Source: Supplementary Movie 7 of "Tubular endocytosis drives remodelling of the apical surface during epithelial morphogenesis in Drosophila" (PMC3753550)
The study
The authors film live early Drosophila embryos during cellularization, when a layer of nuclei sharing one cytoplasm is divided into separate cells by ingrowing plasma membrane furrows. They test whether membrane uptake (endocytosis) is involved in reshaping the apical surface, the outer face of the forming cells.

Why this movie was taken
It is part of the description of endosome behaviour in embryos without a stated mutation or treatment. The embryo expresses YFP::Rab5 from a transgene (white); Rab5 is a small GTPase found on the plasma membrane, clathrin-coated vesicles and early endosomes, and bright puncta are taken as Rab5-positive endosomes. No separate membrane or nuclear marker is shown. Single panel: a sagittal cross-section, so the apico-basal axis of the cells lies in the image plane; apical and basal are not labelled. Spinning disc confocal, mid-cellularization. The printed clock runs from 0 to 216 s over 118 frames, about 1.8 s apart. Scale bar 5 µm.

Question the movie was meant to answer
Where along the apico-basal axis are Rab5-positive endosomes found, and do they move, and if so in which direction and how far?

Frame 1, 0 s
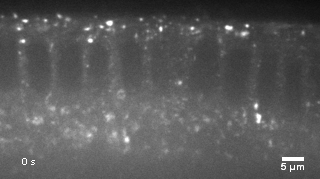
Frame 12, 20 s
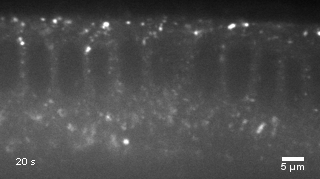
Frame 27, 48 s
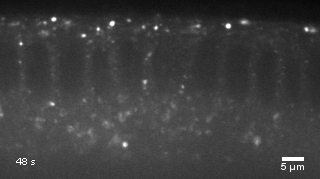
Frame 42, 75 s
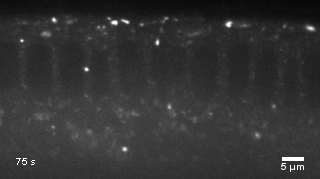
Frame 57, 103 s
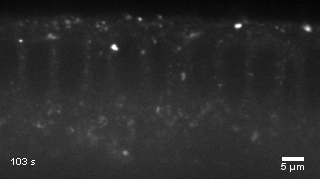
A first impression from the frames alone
A long-lived apical site alternates between compact and spread states, produces the giant cargo, then holds Rab5 signal again. Seen: a bright body sits near this surface site from 0 s to about 122 s, spreads along the surface at 129-135 s, forms a bright body again at 148 s, spreads at 153-159 s, and condenses into the giant at 161-166 s. After the giant leaves, an elongated Rab5 patch is again present there (185-209 s). The notes treat these as separate events. Inference: one persistent apical compartment or uptake hot spot may load by repeated fusion and collapse, then release a packet. A tubular network condensing into a sphere before motor capture could explain the shape changes. Out-of-plane motion or unrelated neighbours could mimic this.

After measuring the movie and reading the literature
Apical Rab5 site: probably several bodies, not one
Above one fly embryo cell, a Rab5 signal that seems to spread and ball up repeatedly gained or lost at least half its brightness in 4 of 5 changes, so it is probably several endosomes seen in a thin slice rather than one compartment changing shape, though a single-plane movie cannot prove this.

The first reader proposed that one apical Rab5 compartment spreads, balls up, releases a giant endosome and refills. No z-stack, optical calibration or membrane marker exists here, so neither this nor my alternative can be proved. The sequence of pictures is real; the single-object reading is disfavoured. All of this is one site in one movie.

Over one cell apex, compact signal is visible for most of frames 1-68. It starts as several puncta, shifts about 2.3 µm near frames 47-52, and dims and spreads at 68-74. A broader body appears at 77-82, a dim bar remains at 83-89, a giant is present by 92 and descends, and an elongated patch is visible at 98-114.

A single compartment changing only shape should keep its bleach-corrected signal. In 4 of 5 changes the total moves at least twofold: 179 to 49, 49 to 187, 187 to 61, 61 to 330. A wider box does not supply the missing signal. A faint patch is also visible beside the compact body in many frames, and at frame 83 the bar and a fainter residue are both present. Several bodies passing through a thin section beside a dim patch is therefore my best reading, at about 0.55.

Measurements against it: fitted flux stays near 90 over frames 69-72 while the peak falls, as true spreading would give. Spread states are elongated, whereas simple defocus should be round. When the giant fades at depth its half-maximum area barely grows, so my comparison with defocus is inconclusive. The bar and giant are continuous in position and two lobes seem to merge. Condensation with added material keeps about 0.3. Global focus change is unlikely as main cause, since sharpness elsewhere is flat, although one body at the right fades at a similar time and furrows drift slowly.

Of two other patches, one (x~190) outlasts a departing body and one (x~50) leaves whole. So 1 of 2 fits a lasting station, and that one event fits budding as well as docking.

The paper, including Fig. 4 for this experiment, already shows persistent apical puncta, basal descent, and Rab5 tubules that form vacuoles. Kiss-and-run of Rab5 vesicles on tubules is known elsewhere. What is left is one event of a known kind. Four other movies could not test it. Z-stacks with cargo and membrane markers would decide.

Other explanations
1. Tubule or network condensing while membrane is added from out of plane, or Rab5 is recruited. Seen for: continuous bar-to-giant path, two lobes to one, elongated bar, steady flux at 69-72; the paper shows tube to vacuole in 60 s (Fig. 2c-f). Against: ~5-fold rise within ~9 s would need a large extra source. No marker to test it. About 0.3.

2. One closed compartment cycling with conserved signal. For: same cell width; one short step (69-72) near conserved. Against: 4 of 5 changes at least 2-fold; bar and residue both present at frame 83. About 0.05.

3. Global focus shift or drift. For: a body at x~309 also fades at 62-71; furrow profile decorrelates slowly from 0.95 to 0.51. Against: left apical sharpness flat at 0.24-0.28 over frames 62-95 (it steps down at 57-60, when bright left bodies leave); cannot give local gains. About 0.1 as main cause.

4. Autofluorescent granule: no YFP-negative embryo; untested.

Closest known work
Nearest: PMC3753550 (source, opened). Same tissue, marker and movie: Rab5-positive tubules make vacuoles that descend, and some puncta persist apically. Left as new: one event (x~190) in which a patch outlasts a departing body.

PMC9359993 (opened at passages): Rab5 vesicles kiss-and-run on SNX1 tubular sorting endosomes. It resembles the spot that touches and leaves the bar at x~190, but in worm gut and HeLa cells with separate compartment markers.

PMC514490 (opened at passages): Rabankyrin-5 on Rab5 endosomes and apical macropinosomes, promoting fusion; no comparable site dynamics in the passages read.

PMC5589913 (search opening only, not opened): Rab35 compartments in the fly embryo; a lead only.

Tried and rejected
Focus change as sole cause: disfavoured by flat sharpness, although furrow decorrelation and the x~309 fade count for some drift.
Conserved in-plane condensation: disfavoured by local and wider-box totals.
Defocus signature: tried by comparing entry and loss with the giant's basal loss; inconclusive, since half-max area hardly grew while second moment did.
Two-Gaussian fits: widths at bounds in several of frames 72-101, so those fluxes are rough; aperture values agree for the giant.
Other movies uninformative, not negative: Movie 6 (cells a few pixels wide), Movie 5 (every third frame decoded, ~14 s apart, puncta), Movie 8 (projection, ~8 s, cargo), Movie 4 (cargo tubules and vacuoles, no Rab5).

